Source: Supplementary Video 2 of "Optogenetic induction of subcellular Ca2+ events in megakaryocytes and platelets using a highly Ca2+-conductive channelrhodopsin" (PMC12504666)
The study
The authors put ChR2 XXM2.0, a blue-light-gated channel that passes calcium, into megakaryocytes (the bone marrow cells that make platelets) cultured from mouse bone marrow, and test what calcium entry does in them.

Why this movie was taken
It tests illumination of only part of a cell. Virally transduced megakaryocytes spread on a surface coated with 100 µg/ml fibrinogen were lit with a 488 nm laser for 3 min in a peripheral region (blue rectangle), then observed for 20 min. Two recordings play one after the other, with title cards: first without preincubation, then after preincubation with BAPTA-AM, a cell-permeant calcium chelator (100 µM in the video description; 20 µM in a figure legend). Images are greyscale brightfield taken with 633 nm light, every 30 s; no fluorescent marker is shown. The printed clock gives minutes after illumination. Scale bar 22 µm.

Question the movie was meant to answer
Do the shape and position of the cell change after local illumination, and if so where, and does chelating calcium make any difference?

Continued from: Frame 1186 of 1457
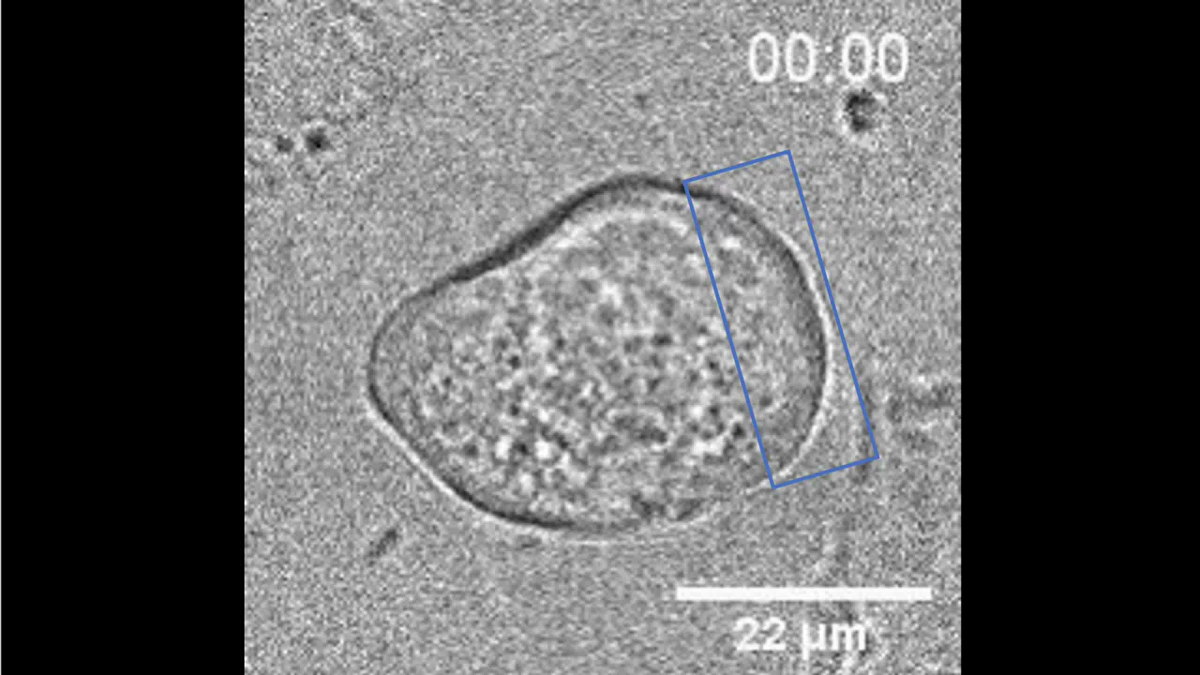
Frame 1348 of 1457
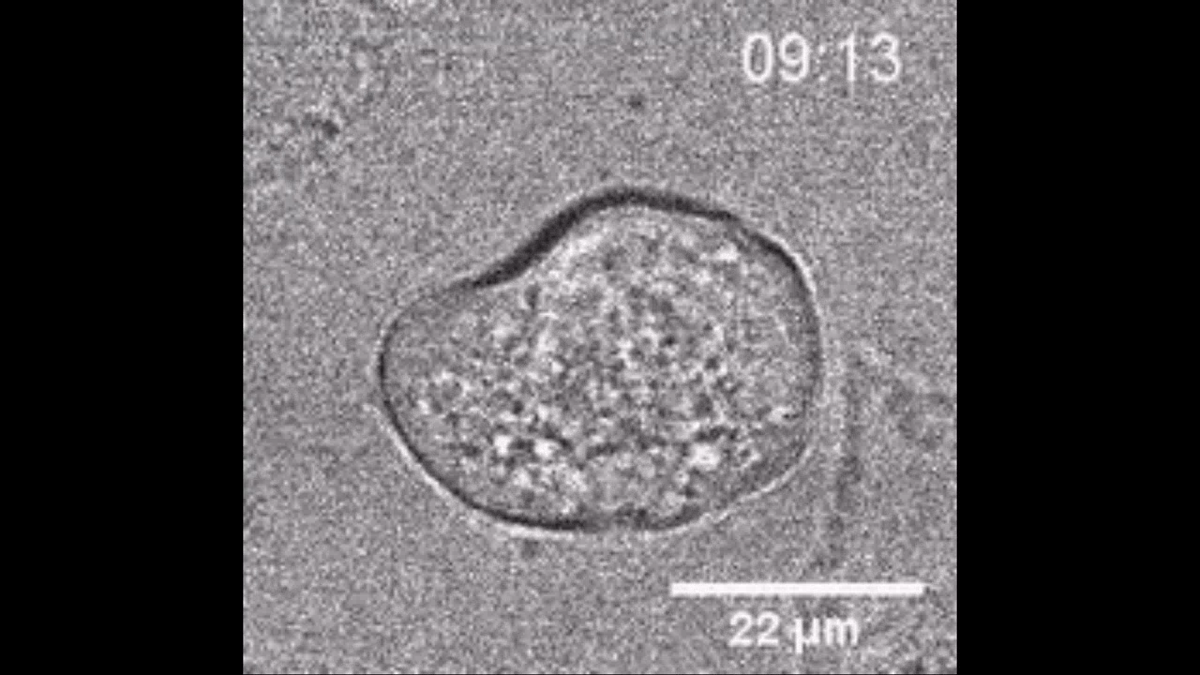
The BAPTA-loaded megakaryocyte does not migrate: nine minutes after illumination the middle of its lit edge has stayed within about 0.5 µm of where it began, whereas the untreated front had gained about 6 µm by the same time. This supports a calcium rise as the trigger for the earlier polarised movement. The cell's front-like shape faced the light from the start, so such asymmetry is evidently not enough to drive migration here.

The cell is not inert. Its far end and upper shoulder draw in gradually by about 1 µm, the concave flank deepens, and the upper lit margin pulls in by 1 µm or slightly more and flattens into a slight corner. Residual actomyosin tension is probably pulling cortex between adhesions that still hold. Granules also rearrange, and the organelle-poor zones beneath the shoulder and lit edge become less distinct, although focus may contribute.

Weak channel expression in this cell, or effects of BAPTA that do not depend on chelation, such as inhibition of the glycolytic enzyme PFKFB3 [PMC10491774], could also explain the missing response.

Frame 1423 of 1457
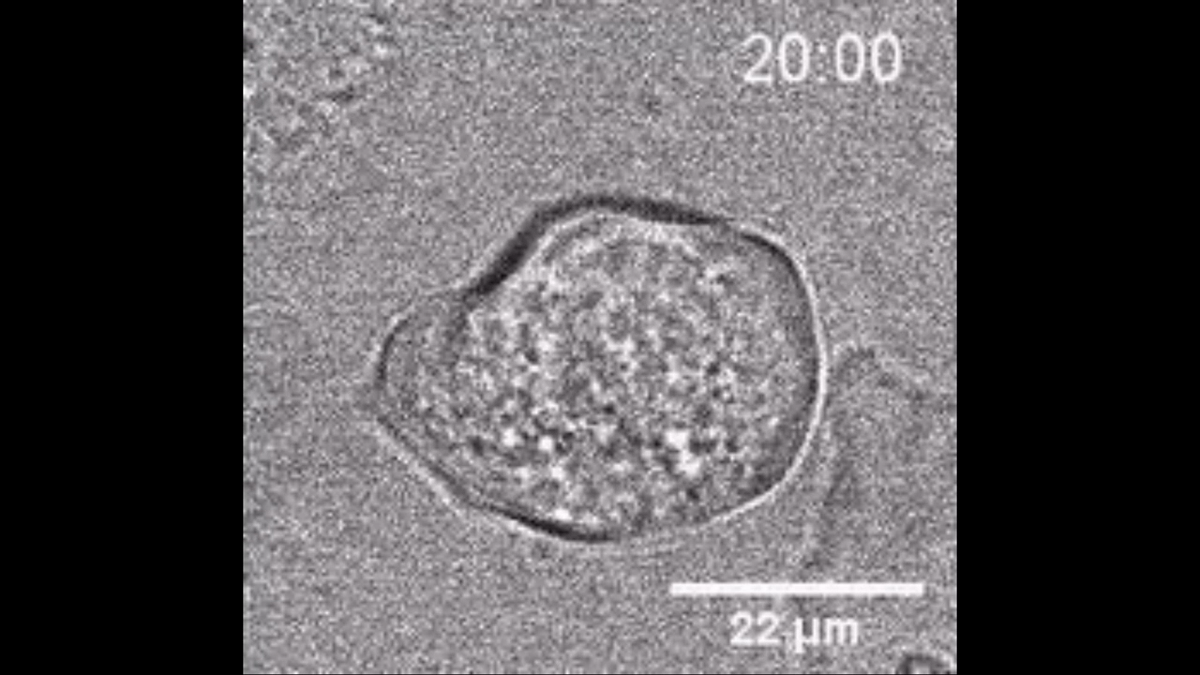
The BAPTA-loaded megakaryocyte finishes the 20 min without migrating: the middle of its lit edge shifts by at most about 0.5 µm, no more than the uncertainty, and the upper end of that edge has pulled in by 1–2 µm overall, whereas the untreated cell had advanced about 15 µm. One cell per condition fits a need for calcium but cannot prove it.

The cell does rearrange internally, mostly after about 13 min. At the far end, granular cytoplasm withdraws by roughly 3–5 µm, leaving an organelle-poor cap whose tip stays in place and sharpens to a point. The adjoining flank deepens into a notch, and the opposite flank straightens. Actomyosin is probably drawing the contents toward the main body while αIIbβ3 adhesions hold the tip, so contraction persists without rear release. The earlier inward movement of the far end therefore did not develop into rear retraction.

This late shift is toward the lit side, so a weak residual polarity cannot be excluded; pre-existing asymmetry could also explain it. The clock then holds at 20:00, so the final stillness is not biological.

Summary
Megakaryocytes adhere to fibrinogen through integrin αIIbβ3, while actin protrusion and myosin II contraction set where the edge lies. ChR2 XXM2.0 lets calcium, and sodium, enter locally under blue light, bypassing receptors.

At 00:00 the untreated cell was broadly spread, with one margin lit for the preceding 3 min. By 01:01 the lit edge had already crept forward by a little under 1 µm, and the opposite margin had begun to draw in. By about 17 min the lit edge had advanced about 12 µm and the opposite side had withdrawn about 18 µm. The cell moved toward the light and its footprint shrank by about a tenth. The front continued at about 1 µm/min to 20:00, reaching about 15 µm in all, with uneven rear release and fibrous remnants left behind. Calcium probably started a lasting polarity, but no calcium, actin or integrin signal was imaged here.

The BAPTA-loaded cell stayed attached. The middle of its lit edge did not measurably advance by 20:00 and the upper end of that edge pulled in slightly, while its far cytoplasm drew inward, mostly after about 13 min.

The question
Shape and position both change after local illumination. The untreated cell advances at its lit edge, retracts opposite and becomes more compact (frames 457, 571, 664, 670, 676 and 727). With BAPTA, the cell changes shape modestly at its far end, flanks and upper lit margin, but neither advances nor releases its rear (frames 1186, 1348 and 1423).

The movie answers clearly for these two cells, but only partly for the causal question. It shows one cell per condition, no period before illumination, and no unlit or channel-free control. The cells also differed in size and spreading. Calcium dependence is therefore supported, not proven; pre-existing polarity, low channel expression or side effects of BAPTA that do not depend on chelation [PMC10491774] remain possible. Other recordings from the same study fit the reading: a megakaryocyte lit for 1 min also shifts toward its lit side, and one preincubated with soluble fibrinogen stays in place while its channel-tagged membranes shift toward the light.

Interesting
First, the untreated cell moves for the whole 20 min after a 3 min stimulus, and its front does not slow. This could mean a self-sustaining polarity, for example through Rap1 or actin–myosin feedback. The movement is certain; the memory is a guess, because calcium could also stay raised after the light, and part of the XXM 2.0 current closes slowly [PMC13382327]. Imaging calcium and F-actin together, then lighting the opposite edge, would test it.

Second, the rear withdraws farther than the front advances and speeds up after 7–8 min, leaving strands on the substrate. Contraction and adhesion release may therefore drive much of the movement, perhaps with calpain cutting talin. I am confident of the withdrawal, but unsure of the mechanism. Blebbistatin, calpain inhibition and traction force microscopy could separate these steps; labelled integrin would show whether the strands contain adhesions.

Third, the BAPTA-loaded cell draws granular cytoplasm about 3–5 µm from its far tip, yet the tip stays put. Internal contraction may tolerate buffered calcium while rear release does not. Confidence is moderate, since focus affects granularity. Myosin and membrane markers in unlit BAPTA-loaded cells would show whether light matters.

